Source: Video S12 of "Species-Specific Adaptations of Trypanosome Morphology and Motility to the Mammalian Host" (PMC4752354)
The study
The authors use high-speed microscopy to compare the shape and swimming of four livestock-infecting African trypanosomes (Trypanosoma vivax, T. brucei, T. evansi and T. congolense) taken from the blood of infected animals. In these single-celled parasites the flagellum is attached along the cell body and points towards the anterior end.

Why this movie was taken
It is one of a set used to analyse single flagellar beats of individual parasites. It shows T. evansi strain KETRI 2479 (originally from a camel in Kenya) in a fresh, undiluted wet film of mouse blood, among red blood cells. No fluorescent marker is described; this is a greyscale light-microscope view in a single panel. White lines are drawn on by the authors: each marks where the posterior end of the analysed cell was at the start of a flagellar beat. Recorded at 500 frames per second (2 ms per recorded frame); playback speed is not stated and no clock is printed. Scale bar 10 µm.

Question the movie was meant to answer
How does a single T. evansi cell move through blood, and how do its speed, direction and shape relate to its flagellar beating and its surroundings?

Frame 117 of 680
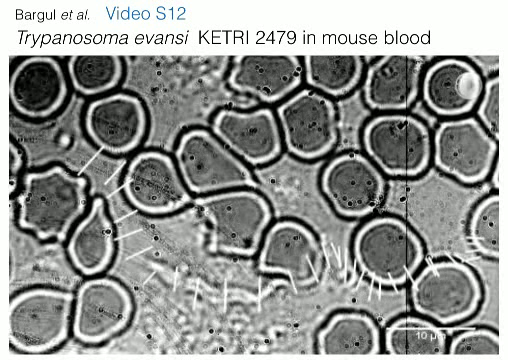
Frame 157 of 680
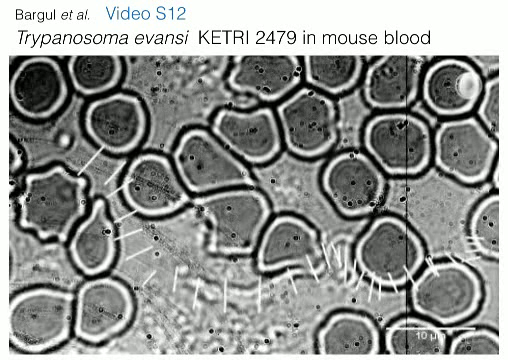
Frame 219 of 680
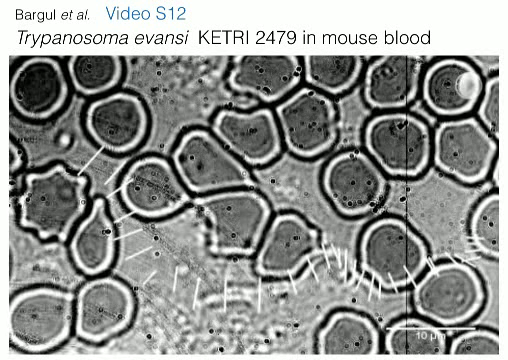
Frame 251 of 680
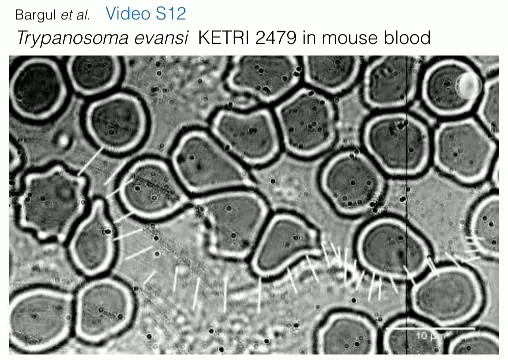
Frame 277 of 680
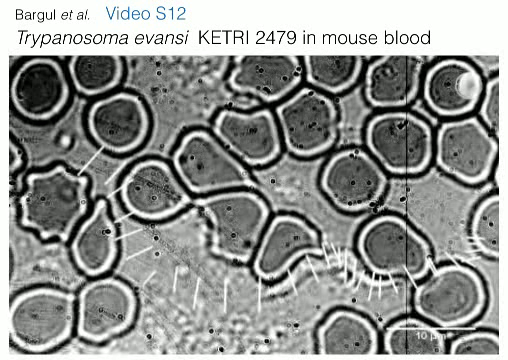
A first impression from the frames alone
The whole cell halts and slips back while only its hooked front touches red cells, then leaves by a different route. Frames: the thin front arches and then folds into a tight loop in the gap (about 157-194). The rear, still in open plasma, drops from about 70 µm/s to a standstill and slips back about 0.6 µm. The loop withdraws, and by 233-251 a band runs along the lower margin of the round cell as swimming resumes. The posterior takes about 0.15 s to reach its next beat mark, several usual intervals. Known: T. brucei can switch to base-to-tip beating, which moves it backward and is favoured by tight obstacles. Inference: this is either a brief, contact-triggered reversal that works as an escape response or passive recoil from a blocked tip. The bend direction is not resolved here, so the two cannot be separated.

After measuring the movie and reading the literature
Blocked parasite briefly reverses, then steers around
In one event in one cell, a swimming blood parasite stops and slips back about one micrometre with its flagellum hooked between two red cells, then leaves by another path; the authors already plot and describe this as one incomplete reversed beat.

What cannot be shown comes first: this is one event in one cell, so whether contact with red cells triggered it is untested, and the pixels alone only suggest the direction of the bend. What is certain is that the cell stalls, slips back and leaves by another path, and that the authors already report it.

The Trypanosoma evansi cell swims flagellum first into a gap between two red cells. Its posterior end reaches x = 197 px by frame 175 and halts, steps to 207, slips back to 197-198 by frames 219-225, then advances (kymograph). With an 89 px scale bar the slip is about 1 µm, not 0.6. Drift is about 1 px over the movie, and frames during the slip are not repeats. Meanwhile the front folds into a loop in the gap, withdraws, and the body later lies against the round red cell.

The reader's clock was wrong. The paper gives 2264 ms for the sequence, so a file frame is about 3.4 ms; approach speed is about 41 µm/s and the long interval about 0.25 s.

I tested bend direction column by column. In an ordinary beat the method finds the expected tip-to-base order, frames 59 to 73 from x = 250 to 230. In the event, half-rise comes at frames 183-185 at x = 312-324 and 195-201 at x = 332-344, base to tip. Against this, the peaks at 332-344 coincide at frame 211, four of ten columns were unusable, and the rear body shows no ordered wave. A passive recoil could give some of this.

The authors' analysis carries the argument. Fig 6E gives beat 8 a negative frequency near -4 Hz and about 10 µm/s, predicting about 250 ms and 2.6 µm; the pixels give about 255 ms and 2.5-2.9 µm, and neighbouring line spacings follow the neighbouring beats. The text says one incomplete base-to-tip wave decelerated the cell, the next beat reoriented the tip, and it accelerated in an altered direction.

Of three other movies opened, one (S3, also T. evansi) visibly shows backing-up; S11 was not measured, and the S8 contact stop could not be. T. brucei work already proposed reversal as escape from traps, with hook-like folding.

The observation is confirmed. A reversed beat is the best explanation, mainly on the authors' scoring. The escape-response idea stays open. What is added, the slip within the beat and the hooked tip, is small.

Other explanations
1. Passive block and elastic recoil with ordinary tip-to-base beating. For: red cells are indented while the front is in the gap; simultaneous bend peaks and unordered rear motion fit it; the paper describes a contact stop with uninterrupted beating for T. vivax S8 (not verified in pixels). Against: half-rise order with a working control, a beat about four times longer than usual, the authors' negative frequency. About 12% as sole cause; may add to the slip.
2. Contact-triggered escape response, as an add-on to the main explanation. For: the tip is in a tight gap just before the slip. Against: one event; the paper says T. evansi reverses often irrespective of medium viscosity, and its S11 T. brucei reverses in an obstacle-free area. About 20%; untestable here.
3. Drift, tracking or repeated frames. Against: checks, and interior bands move back with the edge. About 1%.
4. Out-of-plane rotation faking the slip. Interior bands move back too, but a two-dimensional view cannot exclude it. About 2%.

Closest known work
Nearest: PMC4752354 (source, opened, passages read): same cell, same event, same explanation. Left as new: only the roughly 1 µm slip within the beat and the hooked tip, 1 event.
PMC3499580 (opened, passages read): T. brucei reverses to base-to-tip beating in narrow pillars and collagen, proposed as trap escape from mechanical cues; base-to-tip beats let the flagellum fold back 'producing a hook-like waveform'. Same mechanism; sustained reversal and another subspecies.
PMC6759355 (opened, passages read): T. carassii in zebrafish swims backwards in fins and changes direction on hitting obstacles. Same behaviour class; no single-beat analysis in the passages read.

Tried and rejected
First automatic posterior finder failed on the drawn lines, replaced in a check. Rear-body and red-cell-edge ridge tracking switched edges at 185-203; only edge movement after about 205 was used. Repeat tracking of the rear body gave no consistent wave direction and counts neither way for an incomplete wave. Event columns 308, 316, 320, 328 followed static edges. S8 stop not measurable because of field drift. Body-strip correlation was weak when the wave shape changed. 2 ms per file frame rejected because it disagrees with Fig 6E.

